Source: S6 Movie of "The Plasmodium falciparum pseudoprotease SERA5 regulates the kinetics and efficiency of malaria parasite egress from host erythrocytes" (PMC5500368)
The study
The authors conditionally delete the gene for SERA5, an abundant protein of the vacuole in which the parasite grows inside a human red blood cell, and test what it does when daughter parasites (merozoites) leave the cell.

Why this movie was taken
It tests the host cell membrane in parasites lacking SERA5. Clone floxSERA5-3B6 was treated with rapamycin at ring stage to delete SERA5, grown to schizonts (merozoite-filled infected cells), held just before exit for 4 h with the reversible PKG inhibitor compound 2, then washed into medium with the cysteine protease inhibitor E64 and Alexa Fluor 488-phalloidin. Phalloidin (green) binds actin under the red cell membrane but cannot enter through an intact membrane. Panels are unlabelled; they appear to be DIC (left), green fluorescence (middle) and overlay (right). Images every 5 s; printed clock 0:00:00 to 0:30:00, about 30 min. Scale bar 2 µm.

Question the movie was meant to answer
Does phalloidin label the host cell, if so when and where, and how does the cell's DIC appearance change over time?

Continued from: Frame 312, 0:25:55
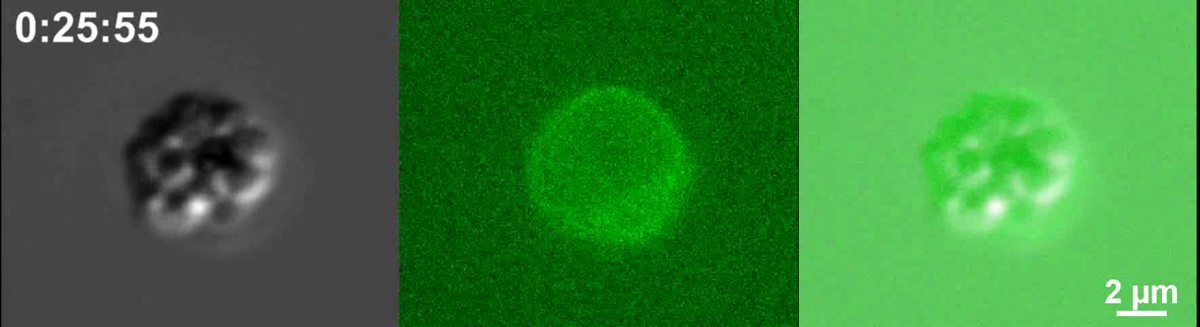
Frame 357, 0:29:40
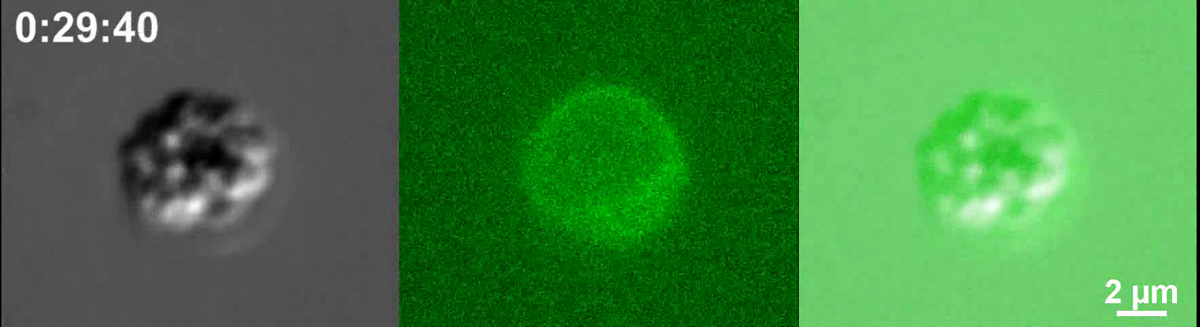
The schizont ends the interval as it began: a leaky but unburst red cell sac with its merozoites still trapped, nearly 14 minutes after phalloidin was first detectable. The labelled rim shows no gap or curling and no parasite escapes, so losing SERA5 does not let this cell bypass the E64-sensitive step. In other work, the parasite protease SERA6 drives cleavage of β-spectrin at this stage, and parasites lacking SERA6 make the host membrane porous without rupturing it (PMC8167364); its inhibition would leave the skeleton intact enough to hold the sac together.

The phalloidin crescent persists over the parasite-free margin, its inner edge following the merozoite mass. This supports sloping membrane skeleton there, with parasites and pigment dimming the signal elsewhere, though dye in the emptied space could contribute. Brightness fluctuates without a steady rise, so further binding is not evident.

The merozoite pattern changes between 0:26:30 and 0:27:10, then largely holds around the fixed haemozoin. DIC brightness shifts at the same time, so focus or a slight tilt is likelier than active movement.

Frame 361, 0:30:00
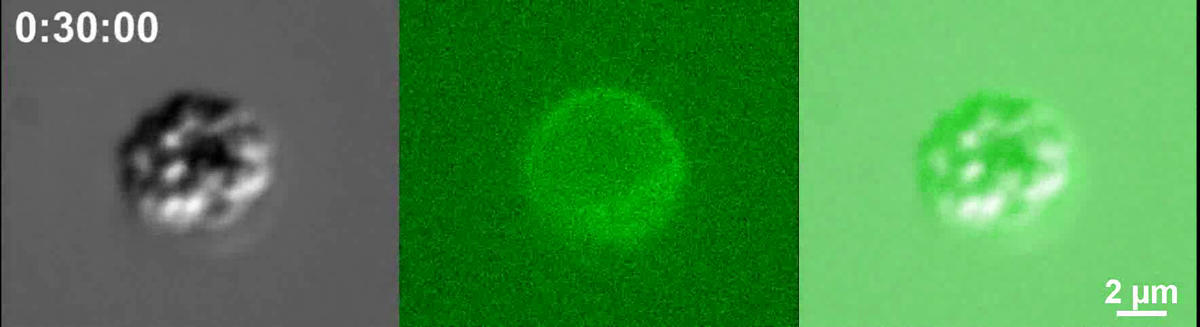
The schizont does not visibly change in these last 20 s: its merozoites stay trapped in a leaky red cell sac, with a closed phalloidin rim and no escape. The slight brightening at 0:30:00 includes the medium, so it is not further dye binding, and the merozoites keep their places around the haemozoin apart from small shifts in contrast.

The recording therefore ends with the cell arrested about 14 minutes after labelling was first detectable. The order of events was rounding of the margin, then within 10-15 s loss of its DIC contrast, distinct merozoites and the first phalloidin on host actin, then two to three minutes of strengthening label and a stable hold. This suggests that the vacuole membrane broke and the host membrane became permeable without SERA5 almost together, while the E64-sensitive breakdown of the cytoskeleton did not follow. One cell without a control cannot show whether SERA5 loss altered the timing, and gene deletion in this particular cell is assumed from the rapamycin treatment.

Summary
A *Plasmodium falciparum* schizont leaves its red cell by breaching two barriers, the vacuole membrane and then the host membrane with its actin-spectrin skeleton. Drifting, defocused cells dominate the first 95 s. One schizont then settles by about 0:01:40 and stays compact, angular and free of phalloidin until 0:15:45, even after another cell bumps into it near 0:10:50. At 0:15:50 its margin has suddenly rounded; by 0:16:00-0:16:05 the outer margin has lost its DIC contrast, probably as haemoglobin escapes, and the merozoites stand out one by one, probably because the unlabelled vacuole membrane has broken. Phalloidin first rises above background at about 0:16:00 and forms a clear rim by about 0:17:00, so dye now reaches actin under the host membrane. Labelling climbs fast to about 0:18:30 and little afterwards, apart from a step near 0:24:00 that coincides with a focus change. To 0:30:00 the cell remains a closed, leaky sac about 6.5 µm across with its merozoites trapped, as expected if E64 blocks the final breakdown of the cytoskeleton.

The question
Yes, phalloidin labels the host cell. None is detectable up to 0:15:50; it is first detectable at about 0:16:00, visible by 0:16:30, a clear rim by about 0:17:00, and persists to 0:30:00. It follows the host cell periphery and is strongest over the parasite-free margin. In DIC, an angular, packed schizont becomes rounder with distinct merozoites, and its outer arc fades to a ghost-like edge, without rupture. The movie answers the descriptive question clearly for one cell. It only partly answers what SERA5 does: leakiness can occur without it, if the gene was deleted here, but timing and frequency need control cells and more schizonts. The study's companion recording without E64 (S1) shows SERA5-lacking cells rupturing earlier than controls, so the wait of almost 16 minutes seen here should not be taken as a delay caused by losing SERA5.

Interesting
1. Rounding precedes detectable phalloidin by only about 10-15 s, and labelling then builds over two to three minutes. Vacuole breakdown and host membrane opening may be almost simultaneous, with slow dye entry or binding afterwards. In other work the vacuole membrane ruptures just before or as the host membrane becomes porous (PMC8167364, PMC10325081). Confidence is fairly high for the timing, low for pore size, since slow binding would mimic slow entry. Test with a vacuole membrane marker and dextrans of graded size.

2. The outer margin fades in DIC within about 10-15 s, just before phalloidin is clearly visible, yet the labelled sac still extends beyond the parasites. Haemoglobin may drain quickly while the skeleton keeps its shape. Confidence is high for the fading, moderate for its cause. Test by measuring haemoglobin absorbance alongside phalloidin.

3. Haemozoin shifts only about 0.4 µm while the surrounding merozoites become distinct, and later some merozoites rearrange around it. The residual body may be tethered, or may simply be wedged among parasites. Part of the new distinctness could also be optical, as haemoglobin leaves. Confidence is low, because focus and tilt shift. Test with 3D imaging of labelled merozoites and residual body membrane.

